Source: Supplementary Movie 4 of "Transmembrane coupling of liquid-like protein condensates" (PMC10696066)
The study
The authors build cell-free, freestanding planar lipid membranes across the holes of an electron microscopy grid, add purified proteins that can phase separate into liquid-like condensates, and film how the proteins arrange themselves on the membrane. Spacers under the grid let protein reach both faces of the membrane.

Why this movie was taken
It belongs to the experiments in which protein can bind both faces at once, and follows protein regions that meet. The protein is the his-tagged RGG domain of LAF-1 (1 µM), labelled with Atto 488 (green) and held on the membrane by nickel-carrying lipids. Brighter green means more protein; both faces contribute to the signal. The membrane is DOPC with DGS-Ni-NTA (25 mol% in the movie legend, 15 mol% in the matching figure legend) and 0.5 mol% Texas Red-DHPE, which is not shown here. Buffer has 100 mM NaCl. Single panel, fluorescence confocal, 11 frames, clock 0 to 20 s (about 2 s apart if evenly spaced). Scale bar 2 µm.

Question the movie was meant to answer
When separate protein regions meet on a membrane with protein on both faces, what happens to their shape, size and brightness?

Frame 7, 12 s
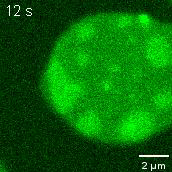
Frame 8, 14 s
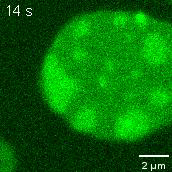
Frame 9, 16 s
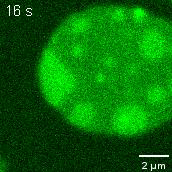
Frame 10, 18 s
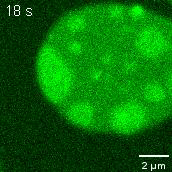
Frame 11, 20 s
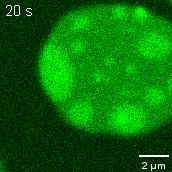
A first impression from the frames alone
The small layer slides in until its edge reaches the large layer's edge, then stays aligned through a reversal of motion. Seen: the dim exposed lobe shrinks until no rim can be resolved at 14 s. The bright area's outer border then stays flush with the large region's margin to 20 s, advancing until 18 s and then retreating. It neither re-emerges nor separates from the margin inward. Two layers that ignored each other across the bilayer should keep sliding or drift out of alignment. Known: domains in opposite lipid leaflets often register. Inference: tethered protein layers may also have a registration force, making an aligned double edge cheaper than two separate edges. Shared flow remains an alternative, since only three intervals follow alignment.

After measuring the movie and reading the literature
Small protein layer stops flush with large layer's edge
A small protein patch slides under a larger one on the other face of a membrane until it is covered, ending with its rim along the larger patch's rim; the same ending is seen in four of four such entries, but nothing here shows that the rims hold each other.

The test that would settle the cause, a different dye on each face with one layer displaced, cannot be done on these one-colour movies. What can be measured is where the edges go.

In Movie 4 a small layer slides into a larger one. Brightness shows that they lie on opposite faces: the single layers should add to about 214 grey levels and the overlap reads 217-219. The overlap grows to 1250-1290 px, the area of the small layer plus the interior spot it merges with.

The first reading is too early on timing. The two edges are 0.35 µm apart at 14 s and 0.18 µm at 18 and 20 s, with synthetic gaps well recovered. Flush dwell in this movie is one interval. The reversal at 18-20 s is about 2 px and mostly shared by the whole region, so it tests nothing.

The flush ending repeats. In Movie 5 all three entries close: β1 from 0.98 to 0.27 µm in 4 s, β2 from 0.99 or more to 0.33 µm in 14 s, β3 from 0.99 or more to 0.27 µm in 18 s. With Movie 4 that is 4 of 4.

Is an edge force needed? Not on this evidence. If overlap pays per unit area, the pull vanishes when the last sliver is covered, which is where the edges meet. Unrelated bright areas also move about 0.2 µm or less within the large region over 14-20 s, so a layer staying put for seconds is unsurprising. In Movie 3, none of four nested layers becomes flush; their measured rim is 0.6-1.3 µm, where zero reads 0.33.

Some measurements cut the other way. In Movie 4, two of four older areas near a visible margin are at or near flush. In Movie 5 the bright areas already hug the rim before the first entry. A preference for shared edges, especially below 0.2 µm, therefore remains possible; lipid theory puts the favoured offset near 3 nm. Fusion with a bright area on the same face may also help to pull layers in. The elongated final shape does not decide, since coupled regions round slowly.

The paper already reports stable coupling, says that layers passing over one another were never seen, and draws a near-flush edge. Line tension is on its list of causes. I found no measurement of edge distance in the text and figures read. The observation is therefore partly right and mostly published; the edge-force reading is not supported. The one thing left to follow up is entering versus nested placement, with two colours and many events.

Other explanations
1. Edge registration or shared-edge line tension (the reader's inference), about 20%. For: 4 of 4 flush stops; rim-hugging areas in Movie 5; contact elongated along the margin. Against: Movie 3, 0 of 4 nested layers; two offset areas in Movie 4. Elongation is not decisive: the paper's Fig. 5d shows coupled regions take tens of seconds to round, and a fused pair in Movie 3 took about 20-30 s. A force acting below about 0.2 µm cannot be seen.
2. Same-face fusion with an interior bright spot draws the layer inward, about 12% as main cause. For: the lobe merges with a spot at 6-10 s and the areas add; β1 and β2 join bright areas too. Against: in β3 the opposite-face layer was already one large area, so this is weak, not excluded.
3. Shared flow or drift, about 3% for the approach; it accounts for most of the reversal.
4. Same-face fusion of the two regions themselves. Rejected: brightness adds, 214 expected, 217-219 measured.

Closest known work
PMC10696066 (source, opened): nearest; same event, stable coupling and candidate mechanisms. Left over: the edge-gap measurement and the entering-versus-nested contrast.
PMC7115998 (passages opened): two-dye registration of lipid domains in a freestanding bilayer; rim line tension versus area-proportional forces. Same question, lipids instead of tethered protein.
PMC7058020 (passages opened): theory that opposing lipid domain boundaries settle about 3 nm apart. This is the proposed edge force, at a scale the movie cannot resolve.
PMC10257014 (passages opened): interleaflet coupling in hemifused vesicles; no sliding protein layers.
PMC7198703 (abstract only): review of leaflet registration.

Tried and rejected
Leftmost point of the outline as margin tracker: biased by the lobe early, used only for 18-20 s. First mask blanked bright noise pixels; redone. Largest rim gap over the whole of Movie 5: not local to the entries and rises again (0.47 at 88 s, 0.62 at 96 s); the sector map places those late gaps (up to 0.79 µm) at the remaining uncovered patch, not the entry sites. Distances for bright areas by the right frame edge of Movie 4 (1.0-1.7 µm): dropped, the margin there is out of view. Elongated shape as proof of edge wetting: not decisive.

